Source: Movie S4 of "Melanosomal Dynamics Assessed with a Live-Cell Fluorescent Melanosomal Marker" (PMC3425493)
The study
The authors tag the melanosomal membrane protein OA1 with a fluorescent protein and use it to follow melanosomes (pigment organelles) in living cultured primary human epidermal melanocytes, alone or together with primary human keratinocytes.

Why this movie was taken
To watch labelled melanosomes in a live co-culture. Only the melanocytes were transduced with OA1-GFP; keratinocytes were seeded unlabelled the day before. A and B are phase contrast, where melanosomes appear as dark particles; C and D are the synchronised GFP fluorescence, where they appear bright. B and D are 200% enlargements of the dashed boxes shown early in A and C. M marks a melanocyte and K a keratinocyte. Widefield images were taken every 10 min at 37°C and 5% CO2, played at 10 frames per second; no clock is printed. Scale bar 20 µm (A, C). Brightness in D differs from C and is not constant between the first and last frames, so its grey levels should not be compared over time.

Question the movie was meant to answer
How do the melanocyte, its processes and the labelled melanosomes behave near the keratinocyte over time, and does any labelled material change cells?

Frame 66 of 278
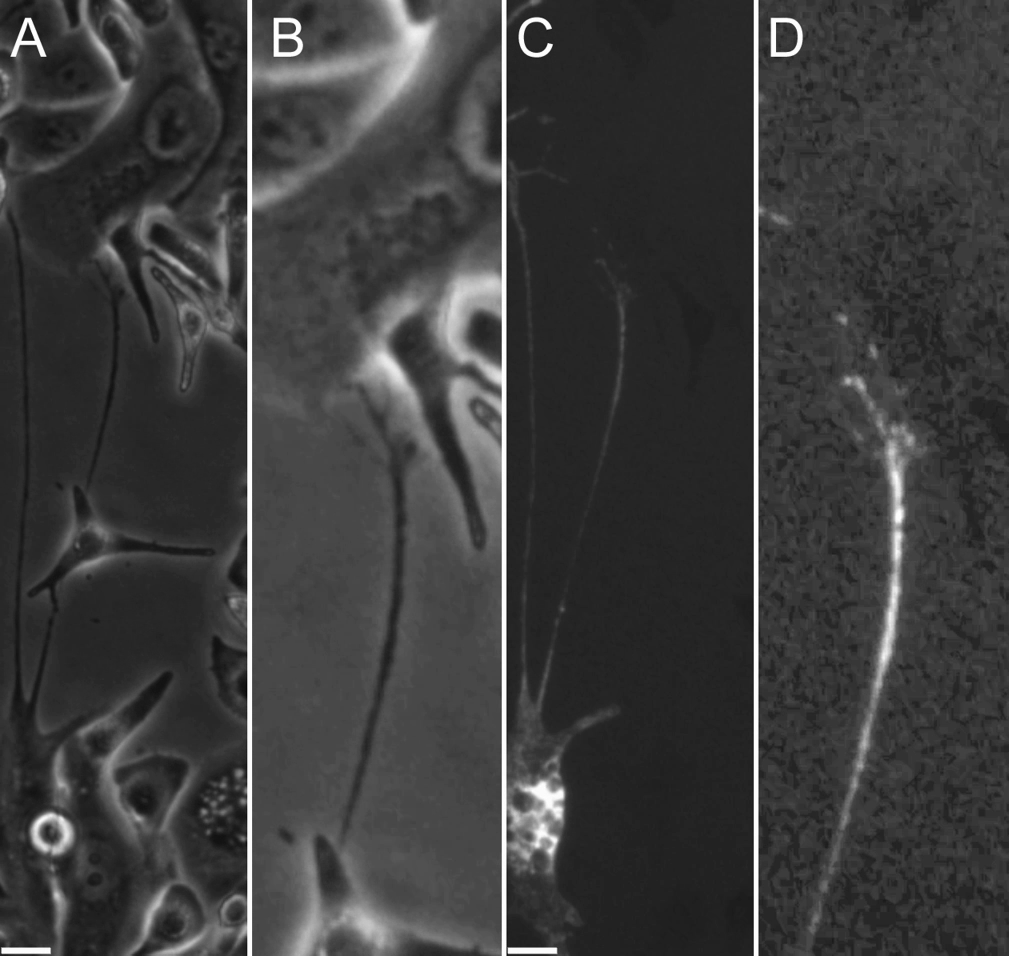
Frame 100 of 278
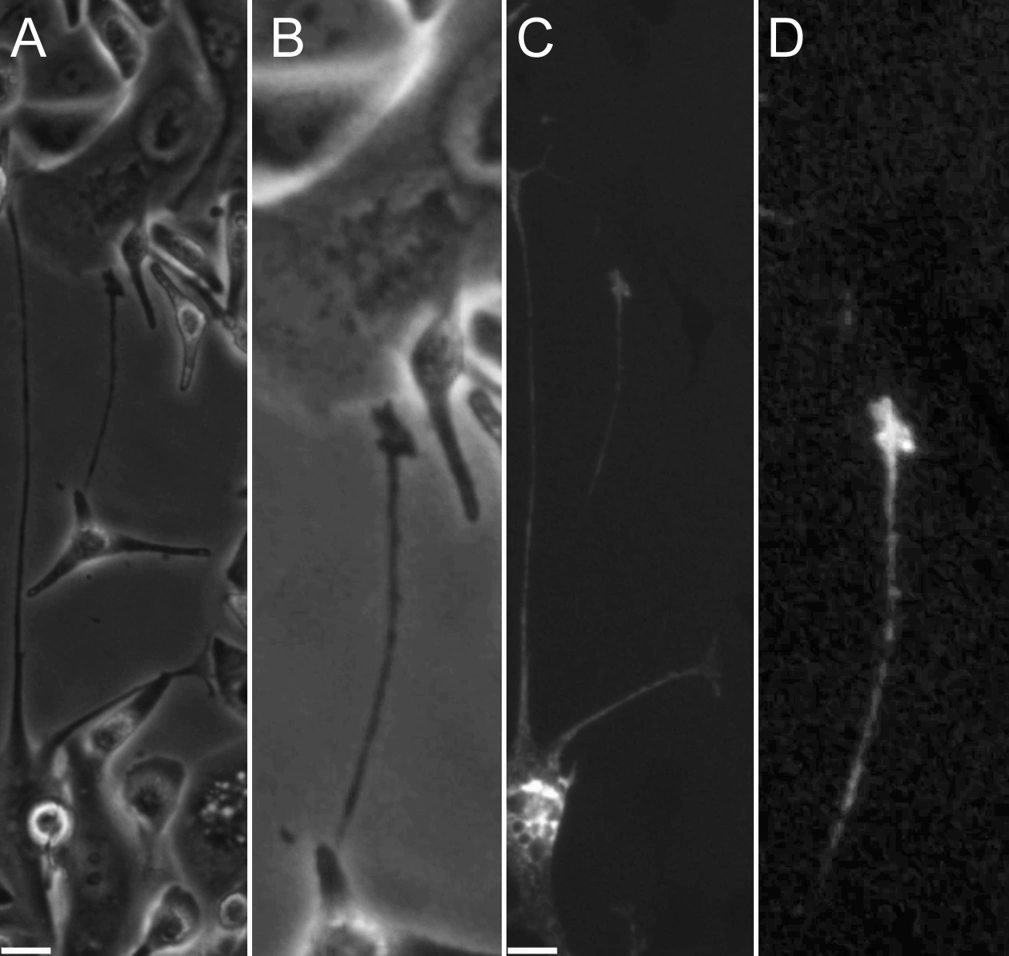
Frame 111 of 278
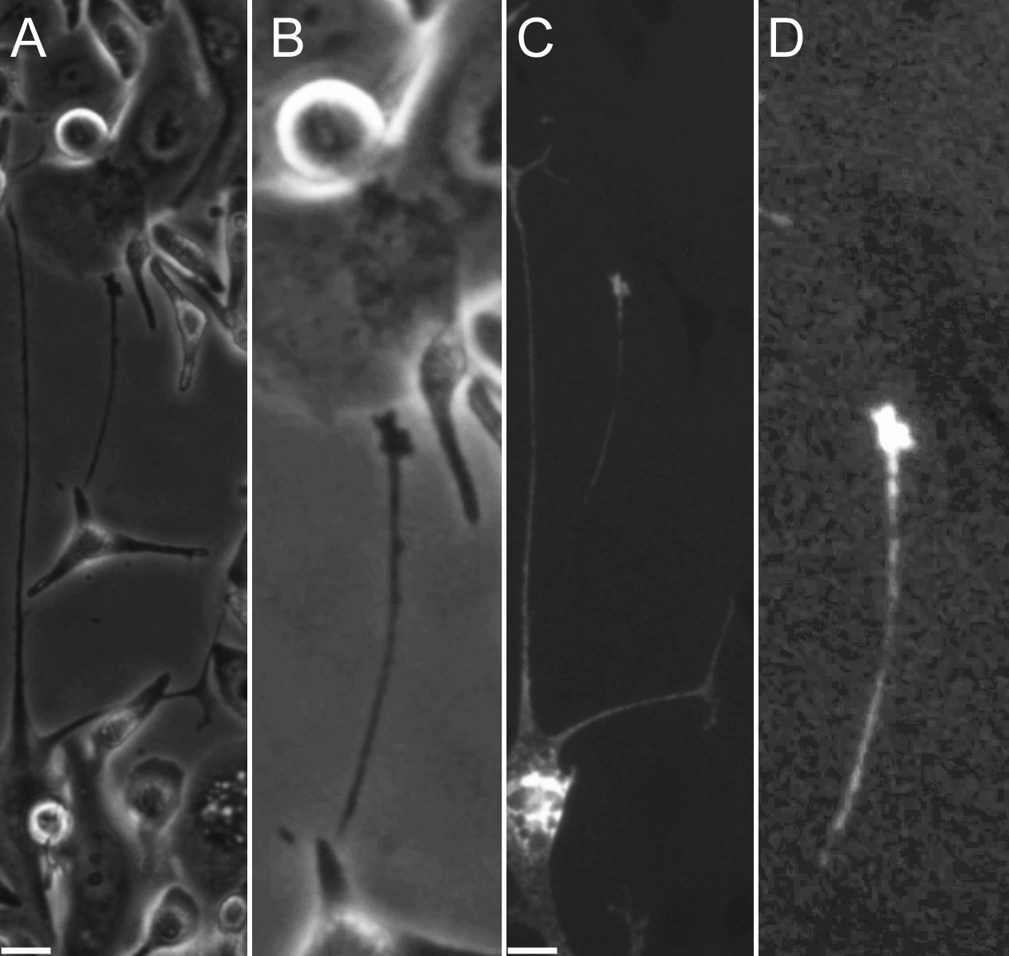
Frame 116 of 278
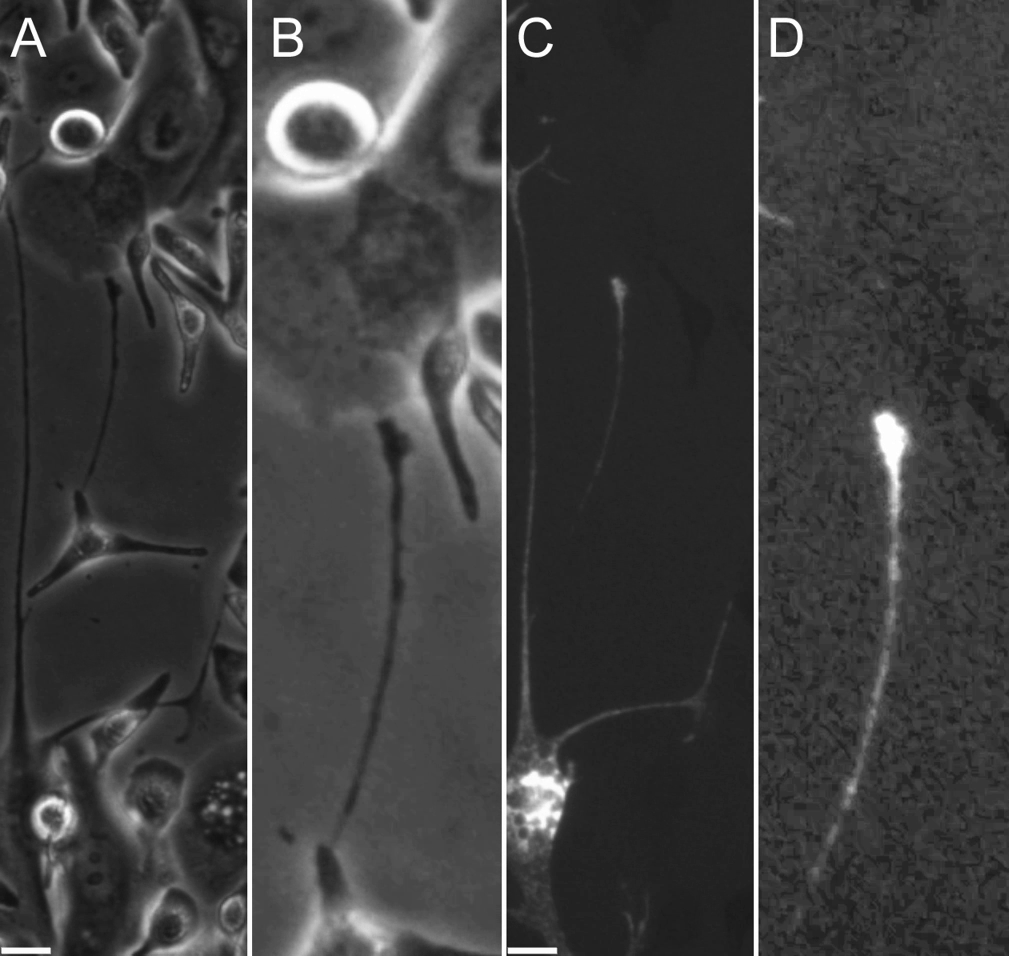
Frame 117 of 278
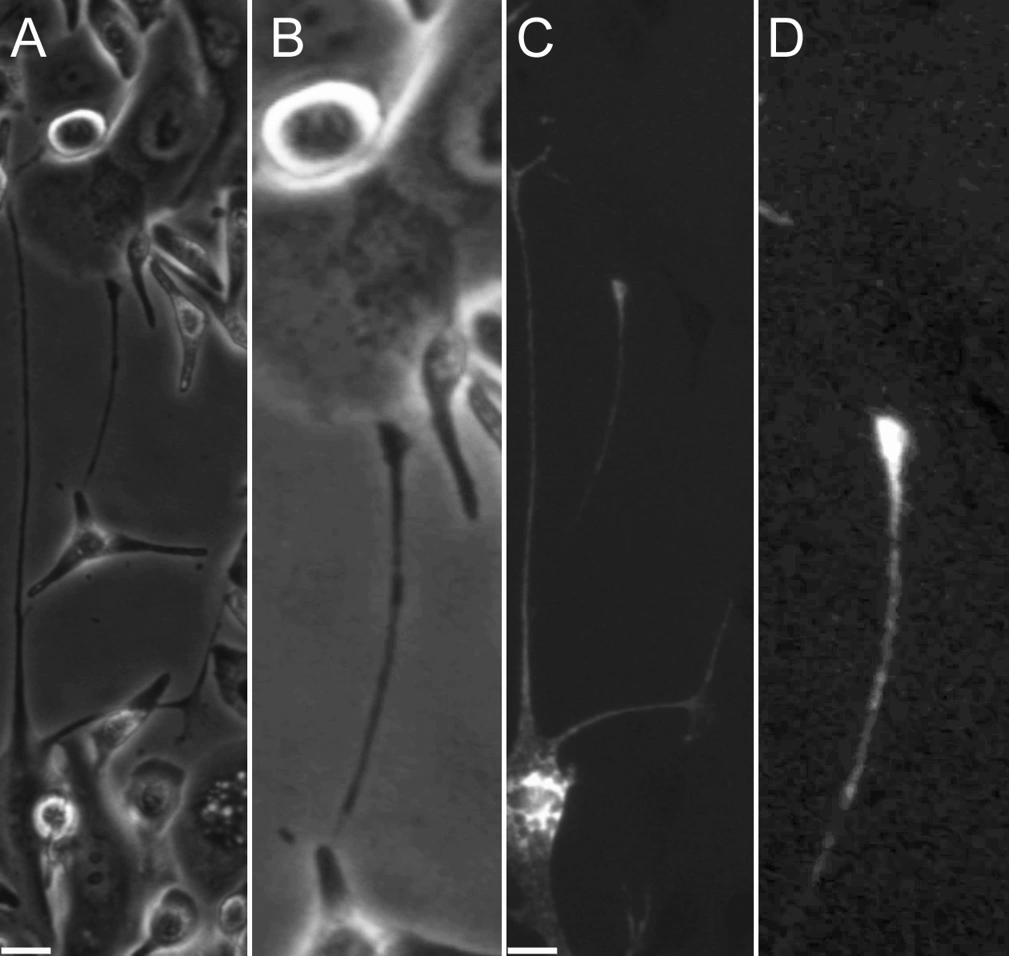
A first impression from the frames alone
Labelled claw tips stay behind on K, and one moves deeper while the dendrite withdraws. Seen: the outermost OA1-GFP spot stays put as the claw shrinks (frames 72-88). A second tip separates around frame 81 and coincides with a phase-dark granule. It moves about 8 µm inward over K by about frame 99, opposite to the collapsing claw. Dim spots with no visible link to the club remain traceable to about frame 125. Established: transfer by engulfed dendrite tips or shed packets has been proposed. Inference: K may carry or engulf abandoned filopodium tips. The later fading could be bleaching, defocus, degradation in K or simply the darker display. This is the movie's only persistent transfer candidate.

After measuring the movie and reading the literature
Pigment packet left on skin cell moves inward
In one filmed pair of cells, a pigment cell's branch pulls back from a skin cell and leaves two glowing packets behind, one of which travels about 11 micrometres further over or into the skin cell, and this is the transfer event the authors themselves published the movie to show.

Melanocytes hand pigment to keratinocytes, but how a melanosome leaves one cell and enters the other is disputed. The first reader noticed labelled spots staying behind over keratinocyte K as a melanocyte's claw-like dendrite tip collapses, one of them moving deeper. Uptake itself cannot be tested here: the movie is a single selected widefield plane with no marker of K's membrane.

The observation is real, in one cell pair. The second spot leaves the claw at frames 80-82 and is found in 19 of 19 frames to 99, moving 11.1 µm inward at about 4 µm per hour while the claw shrinks to a club. The phase and fluorescence panels are offset by 6 and 8 pixels, measured on the dendrite. Once corrected, the spot lies on a dark granule throughout: mean darkness 9.96, with 0 of 451 displaced tracks as dark. It is labelled and phase-dark, as a melanosome should be. No straight fibre to the claw is detected: 29% of translated paths are as bright. The limit is about 3 grey levels, against 22-62 for visible arms, so a very faint or curved tether remains possible. Of 37 granule tracks near the margin only two move as fast, and both are the packet itself; general inward flow does not explain it.

Some measurements limit the account. Only one of the two spots makes a long run. The other drifts 3-4 µm, becomes a doublet, and has no significant phase match. Continuous tracing ends near frame 104 for the moving spot and 109 for the other. A weak later signal, in 6 of 8 frames from 114 to 121, exceeds the background rate but cannot be linked across the gap.

The interpretation is partly supported. Release with carriage by K is the best reading for this one packet, at about 70%. Engulfment and the moving force are inferred, and surface carriage looks the same. Fading cannot be read as degradation: the comparison streak is unstable, and a stationary granule at the stopping place confuses later identity. Movie S5 is the same recording at lower magnification, so there is no independent repeat.

The paper reports exactly this. The Movie S4 legend announces two transfer events, and Fig. 6 marks both particles and draws their detachment and inward movement. What is added is a speed, a registered phase match, a link limit and a flow control. Related pinching-off and engulfment is published in chick skin (PMC5133614), and a review still calls the evidence for filopodial transfer unconvincing (PMC8123122). It is a check of a published event, not a new finding.

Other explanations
(a) Surface carriage without uptake. For: widefield, no membrane marker. Against: no general inward flow of K granules, but that concerns phase-visible granules, not K's surface. About 40% that it is still outside at frame 99; this is compatible with the best explanation.

(b) A fine tether to the melanocyte persists. For: the link test misses fibres below about 3 grey levels or curved ones. Against: visible arms are many times brighter, and the spot moves away from the retracting claw. About 20%.

(c) Material from the melanocyte's other process at upper left. Against: it is seen leaving this claw. <5%.

(d) Noise, compression or display. Against: 19 of 19 frames and 0 of 451 null tracks as dark in phase. <2%.

(e) Fading: spot 2's aperture signal falls from about 5,000-6,000 (81-92, with 7,187 at 81) to about 2,900-4,100 (94-99), while the upper-left streak's peak contrast stays about 110-155. But the integrated streak varies from 12,000 to 38,000, so defocus, bleaching, display and degradation cannot be separated.

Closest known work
Nearest: PMC3425493 (source, opened), same event, same cells, same movie. Left as new: only a speed, a registered phase match, a link limit and a flow control.

PMC5133614 (opened): chick skin, confocal; melanocyte blebs holding a melanosome pinch off and are engulfed by keratinocytes. Same kind of outcome, with a membrane label; bleb, not filopodium tip.

PMC8123122 (opened, review): four models; says convincing evidence for transfer through filopodia is still lacking.

PMC10379423 (opened, review): filopodia-phagocytosis model, bound filopodia pulled and phagocytosed by keratinocytes; melanin in keratinocytes lacks melanosome markers.

PMC7461560 (opened): fibroblasts engulf secreted melanosome clusters on time-lapse; different recipient and larger packets (4.7 µm).

PMC10739166 (abstract only): Rab7B/42 and protein degradation on melanosomes in keratinocytes.

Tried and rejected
First granule-coincidence run returned no output and was repeated. Per-frame link test was noisy, a second failed on a coding error; the stacked test lacked a proper null, now added. An earlier suggestion that spot 1 had a visible fibre in frames 54-59 is withdrawn: excess 2.17 with side-path SD 4.7 (frames 60-65: 2.52, SD 0.85, not tested against translated paths; 66-72: -0.01). Following the granule in phase to frame 134 was rejected because a stationary granule already sat there. Movie S5 rejected as a replicate.

